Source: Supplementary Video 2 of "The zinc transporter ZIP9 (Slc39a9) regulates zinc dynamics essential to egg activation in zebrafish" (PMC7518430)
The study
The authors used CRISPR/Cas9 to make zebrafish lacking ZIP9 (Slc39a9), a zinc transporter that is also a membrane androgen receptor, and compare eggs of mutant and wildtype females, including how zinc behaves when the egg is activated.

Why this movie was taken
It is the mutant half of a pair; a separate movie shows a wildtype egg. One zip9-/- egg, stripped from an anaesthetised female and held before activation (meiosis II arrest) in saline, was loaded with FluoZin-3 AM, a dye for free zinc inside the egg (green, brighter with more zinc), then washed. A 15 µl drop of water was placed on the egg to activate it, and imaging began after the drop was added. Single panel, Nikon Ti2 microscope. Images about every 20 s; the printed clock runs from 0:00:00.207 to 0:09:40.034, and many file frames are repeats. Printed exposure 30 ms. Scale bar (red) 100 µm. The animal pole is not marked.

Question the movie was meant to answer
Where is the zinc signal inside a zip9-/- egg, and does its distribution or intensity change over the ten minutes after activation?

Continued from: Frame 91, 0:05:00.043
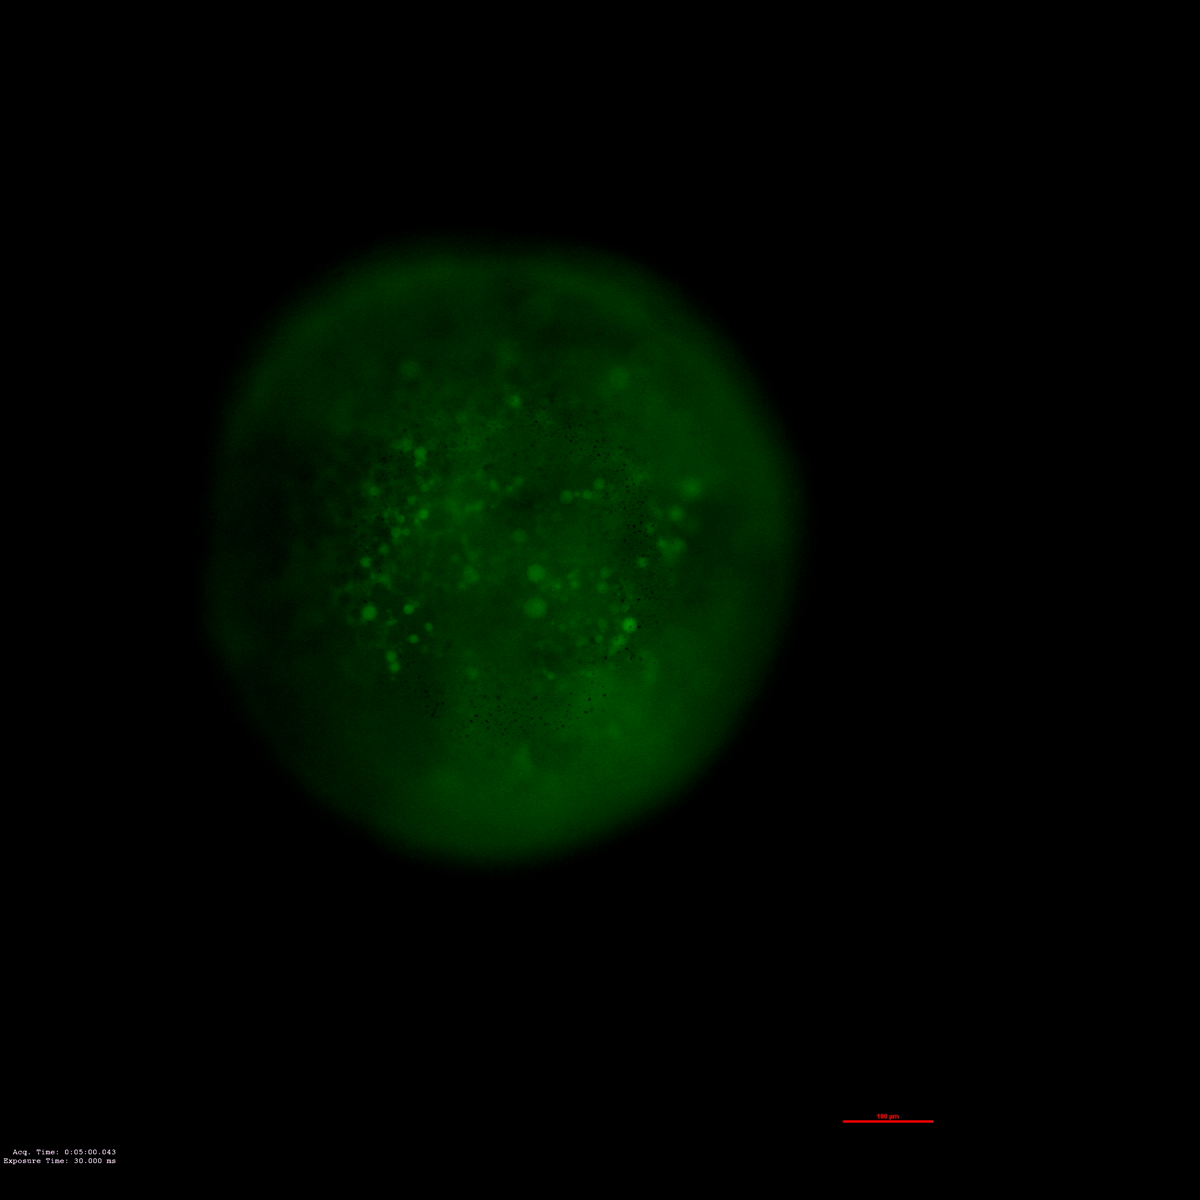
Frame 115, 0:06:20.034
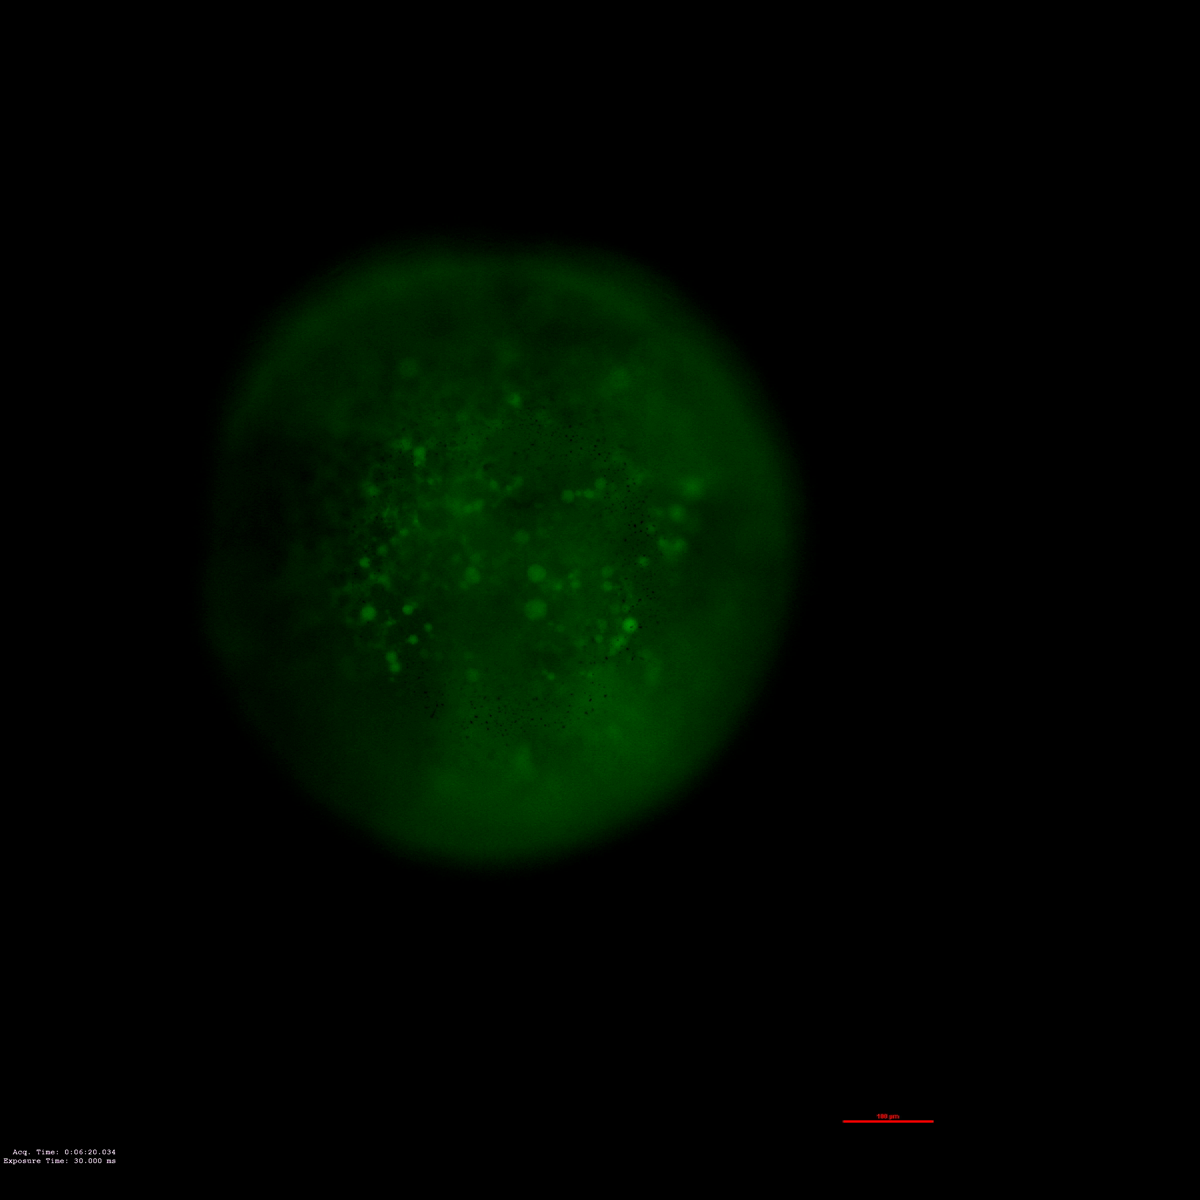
The zip9-/- egg is still releasing zinc-bearing bodies, but the losses now cluster in the inner group facing the first-affected flank. By 5:20 the brightest small body in the middle of that group is gone, by 5:40 a close neighbour has followed, and by 6:20 the middle of the group holds only a faint mesh and a few dim spots. Bodies just a few tens of micrometres away stay put and in focus, so abrupt, late granule fusion remains the best reading. The clustering may mean that one fusion, or the calcium and membrane changes around it, makes nearby granules likelier to fuse, though a few events could cluster by chance.

Elsewhere, the two large central bodies and the short chain beyond them persist, adding to the case that part of the store is non-secretory. The diffuse signal may fade slightly everywhere, which bleaching could explain; it neither brightens near the lost bodies nor gathers at a pole. The margin hardly moves, and no blastodisc is evident.

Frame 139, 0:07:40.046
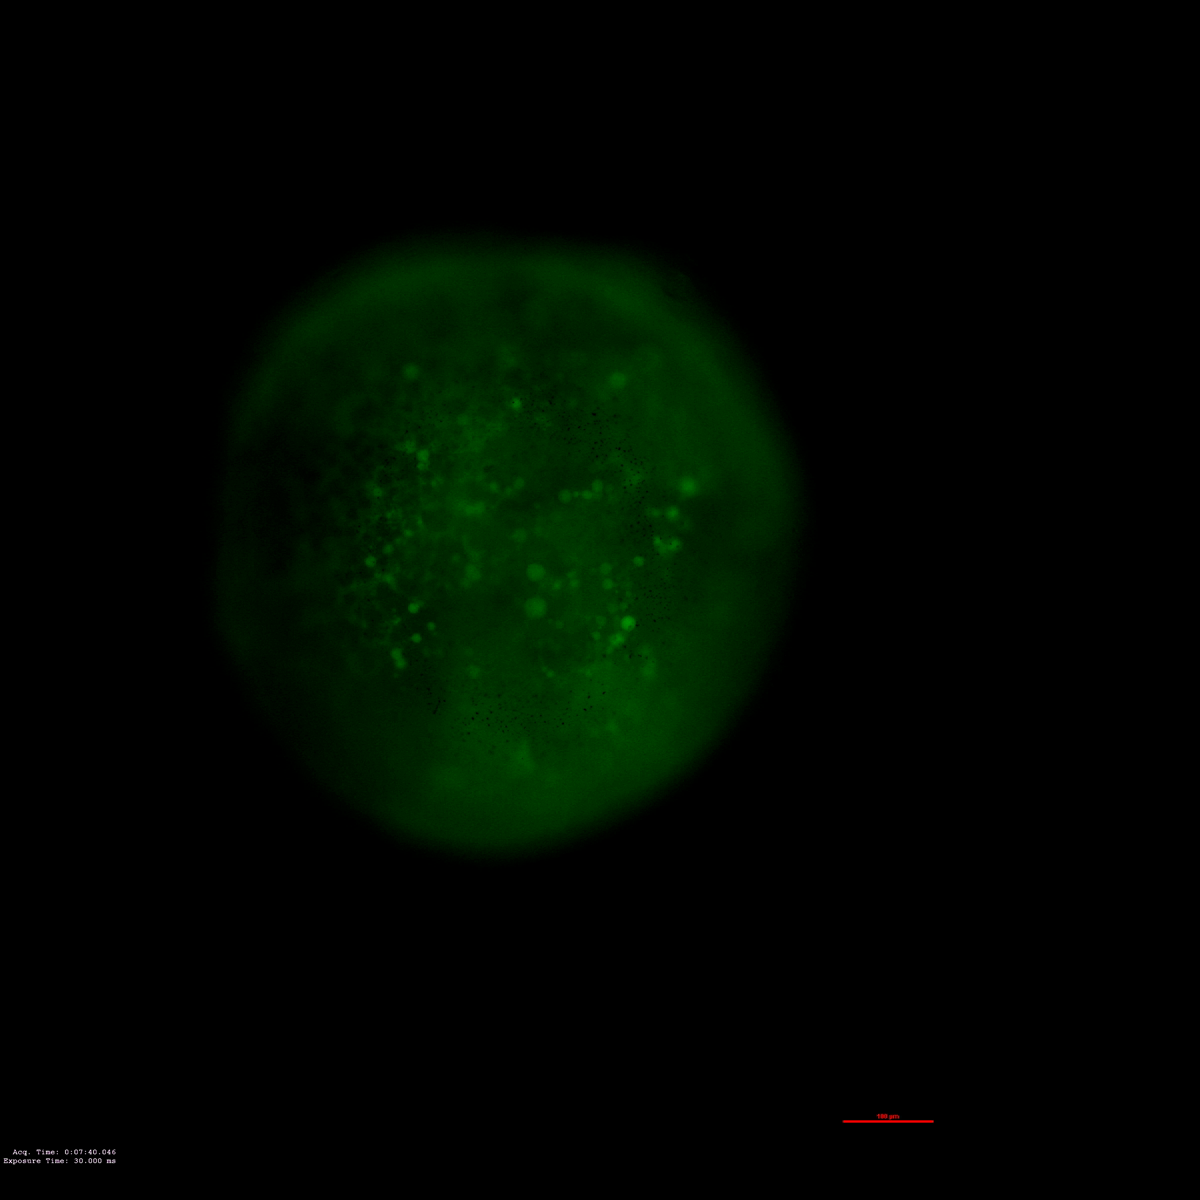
The zip9-/- egg has almost stopped discharging its zinc-bearing bodies, while its cortex seems to contract again. The one clear loss is the large, bright body at the outer edge of the group facing the first-affected flank. It is gone by 6:40, although smaller bodies nearby remain, which fits another single late granule fusion. After that, nearly all the sharp bodies persist, including the central pair, so any pool still able to fuse is probably nearly spent.

Bodies on opposite sides shift a few micrometres toward the centre, mostly within the same 20 s, while the central pair barely moves. The first flank and an adjoining margin draw in by about 10 µm. This convergence suggests cortical contraction rather than drift of the whole egg, but some outer bodies sharpen, so a change in focal depth could contribute.

The diffuse signal neither brightens nor gathers at a pole, and no blastodisc is evident, giving no sign of zinc relocating inside the egg.

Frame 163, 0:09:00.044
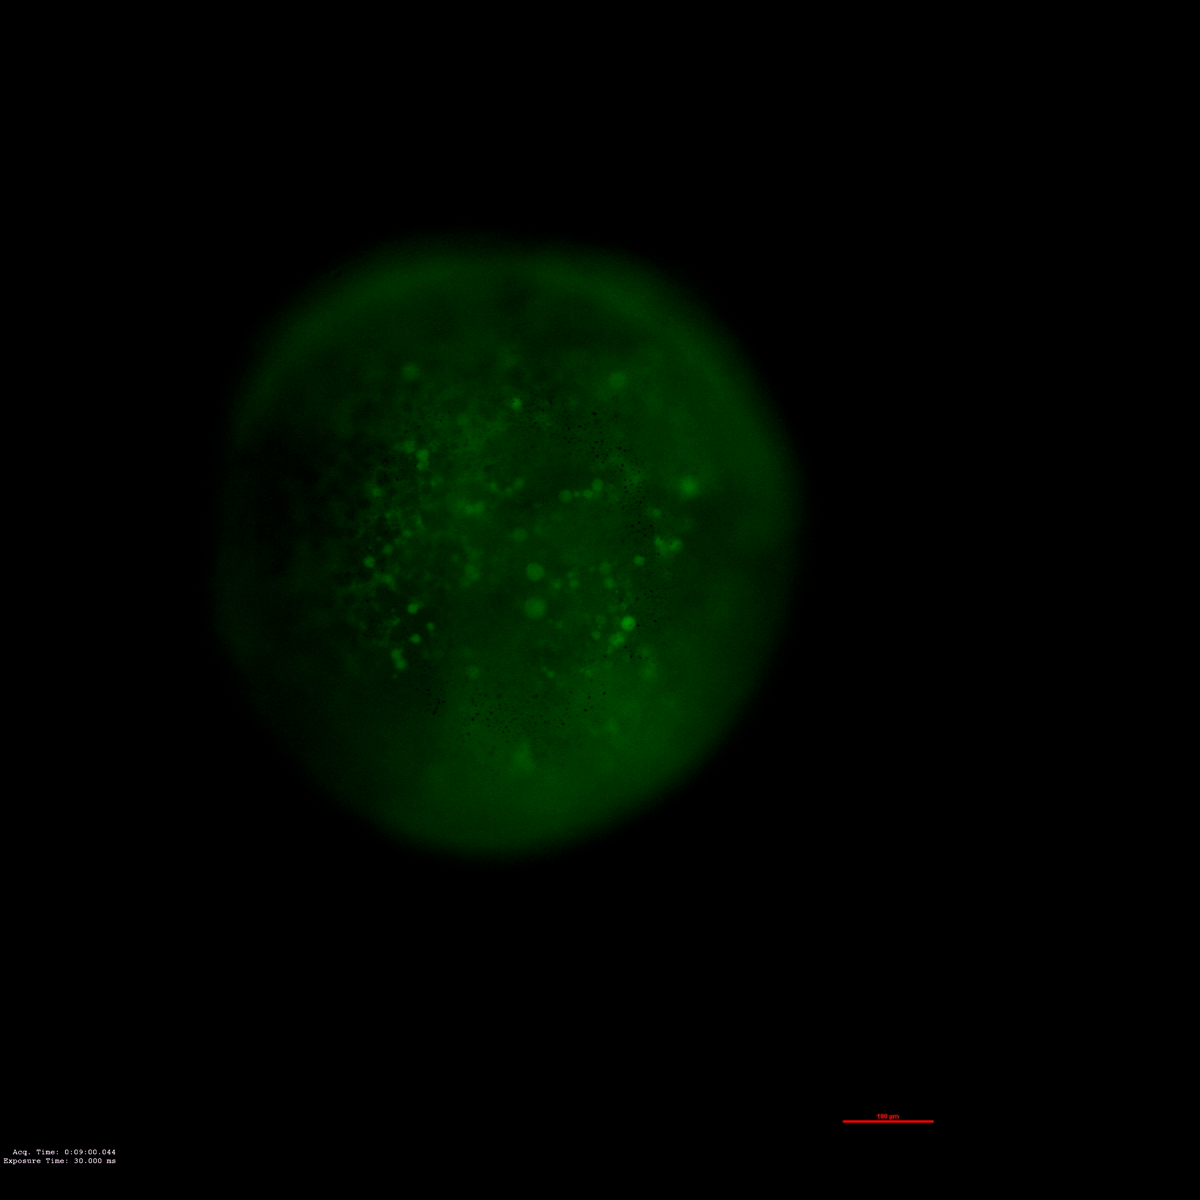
The zip9-/- egg's discharge has nearly run out, with one clear late loss among bodies that otherwise persist. In the cluster near the margin opposite the first-affected flank, a round body roughly 12 µm across is still bright at 8:00 and gone by 8:20. Its dimmer neighbour, the irregular clump beside it and the larger blurred body nearby all hold their position and much of their signal. Such a selective loss fits another cortical granule fusing late, so the releasable pool is small but not quite empty.

The central pair, the short chain and most of both inner groups persist through 9:00, strengthening the case for a retained store, whether unfused granules or non-secretory compartments. The recent inward shift has stopped, so contraction has probably paused again. The diffuse signal dims by nearly a tenth, with no local rise or polar accumulation, yet the retained bodies stand out from it as strongly as before. Uniform bleaching should weaken both, so free zinc or dye may be leaving the diffuse pool while the retained bodies hold theirs.

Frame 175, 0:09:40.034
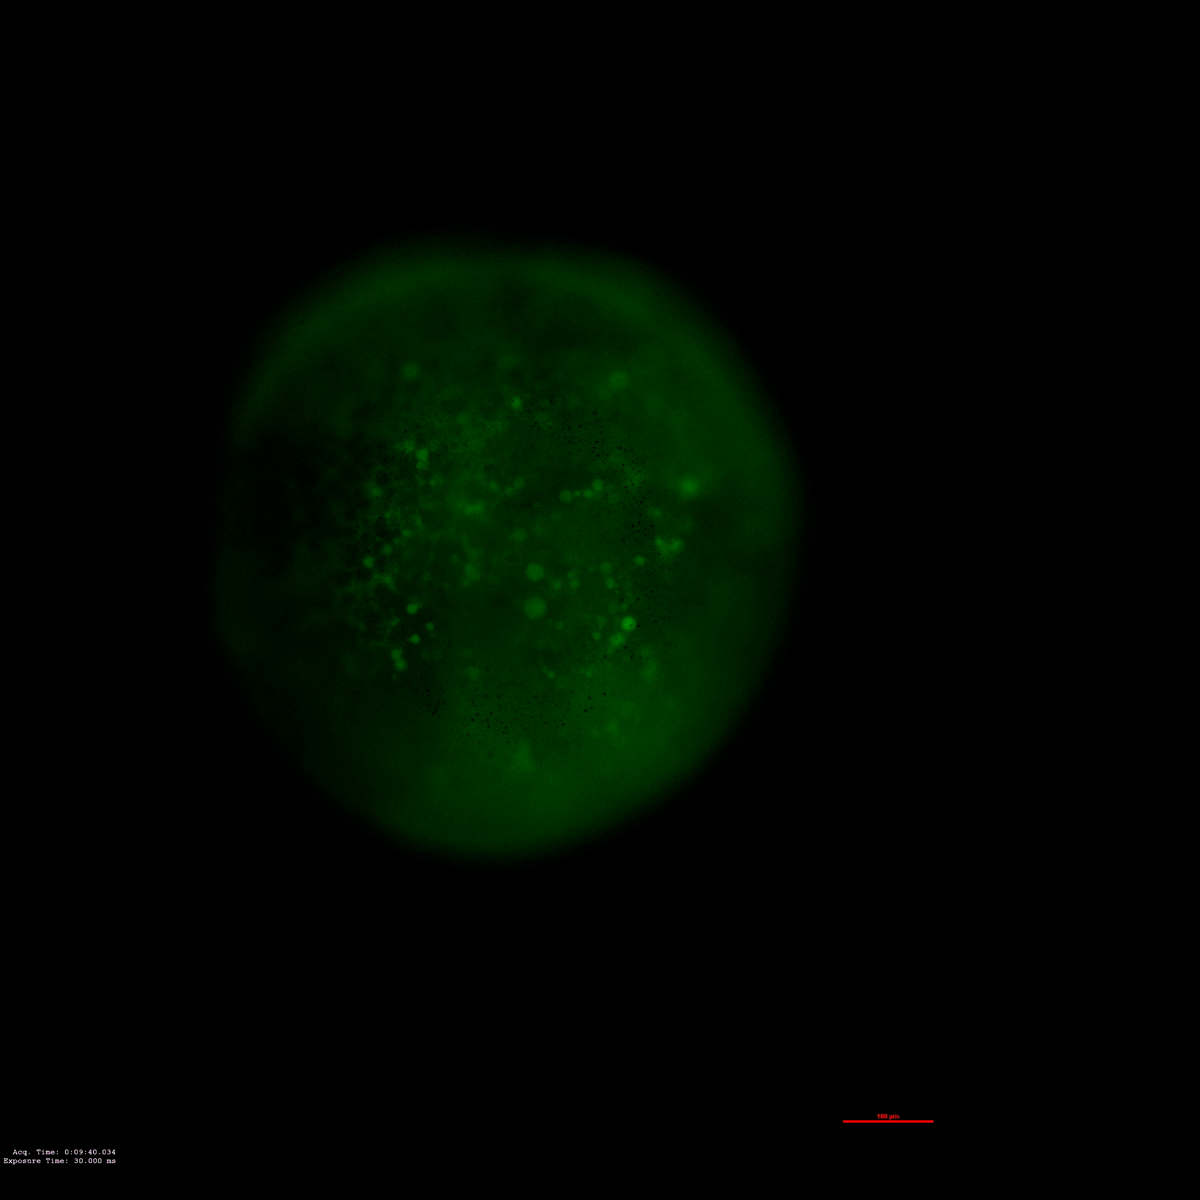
The zip9-/- egg shows no convincing new discharge in the last 40 s. The central pair, the short chain and the bodies on both sides keep their positions and nearly all their FluoZin-3 signal above the surroundings. The margin holds its shape too, so the cortex remains quiet.

Over the ten minutes, this egg has lost about half of its detectable bodies, most of them in the first minute, and kept the rest, which fits a limited releasable pool beside a retained one. The diffuse signal continues to fade; it rose modestly over the centre and far side between about 1:20 and 4:20, but now ends about a third below its starting level there and far lower on the first flank. It shows no polar gathering, and no blastodisc is evident.

Where the lost zinc went cannot be read from the dye inside the egg. It could have been exocytosed, diluted into the cytoplasm or bound, and dye could have escaped with it. Neither membrane fusion nor clear chorion lifting was seen. Incomplete activation could also explain the retained bodies. Whether losing ZIP9 reduced the zinc store or its release needs a wildtype egg imaged and loaded identically.

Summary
A zebrafish egg activated by water normally undergoes a calcium rise and cortical granule exocytosis. This zip9-/- egg starts with FluoZin-3-reporting zinc in discrete bodies, many about 10–15 µm across, over a dim diffuse signal. Within 20 s roughly a third of the bodies disappear, mostly near one flank, and by 1:00 losses extend inward while the opposite side is largely spared. By 2:20 that side is losing bodies too. Single losses at scattered sites follow, including a cluster at 5:20–6:20 and a last clear one by 8:20. Bodies vanish between 20 s frames while neighbours stay sharp, which fits granule fusion behind a spreading activation signal, although neither fusion nor calcium was imaged. About half of the detectable bodies remain at 9:40. The diffuse signal drops everywhere in the first 20 s, rises modestly over the centre and far side from about 1:20 to 4:20, then fades; the first flank only dims. The first flank draws inward mostly in the first 2:20, with a smaller step at 6:20–6:40 when bodies converge, probably through cortical contraction. Nothing gathers at a pole, and no blastodisc is evident.

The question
Largely yes, for this egg. FluoZin-3-reporting zinc lies in round bodies, probably cortical granules mixed with other compartments, and in a diffuse pool. The 0:00 and 1:00 frames show the main change, a marked loss of bodies that begins on one flank. The 5:00, 7:40 and 9:40 frames show slow further loss and a retained set. The movie cannot show where the zinc went or supply a pre-activation baseline. In the companion movie of another zip9-/- egg, a signal for extracellular zinc rises around the egg, so mutants can release zinc. The wildtype egg also loses bodies, but its interior haze brightens by nearly half in 80 s. It was exposed for 9 ms rather than 30 ms, so brightness cannot be compared directly, and one egg of each kind cannot establish a difference.

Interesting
1. Losses start on one flank and reach the other side between about 1:20 and 2:20. A calcium wave could order exocytosis, or water may simply have arrived there first. Confidence in the order is moderate, in the cause low. In the study's wildtype egg imaged for both, calcium rises before zinc leaves. Repeat that in mutants, with the micropyle marked and the water placed at different sites.

2. Some bodies, notably the large central pair, persist through 9:40 and stand out as strongly as at 1:00 while the diffuse signal fades, which argues against simple bleaching. They could be unfused granules, non-secretory zinc stores or a sign of incomplete activation. Persistence is clear; identity is uncertain. Label granule contents with a lectin, use a lysosomal marker, then apply a calcium ionophore and a zinc chelator.

3. The first flank retracts by roughly 50 µm while the opposite margin moves outward by only about 10 µm, and its diffuse signal nearly disappears. This could reflect one-sided cortical contraction, local zinc loss or a tilt out of focus. The other zip9-/- egg also pulls its surface inward on one side. Confidence in retraction is moderate, in mechanism low. Use confocal stacks with membrane and actin markers, a zinc-insensitive dye and actin inhibitors.

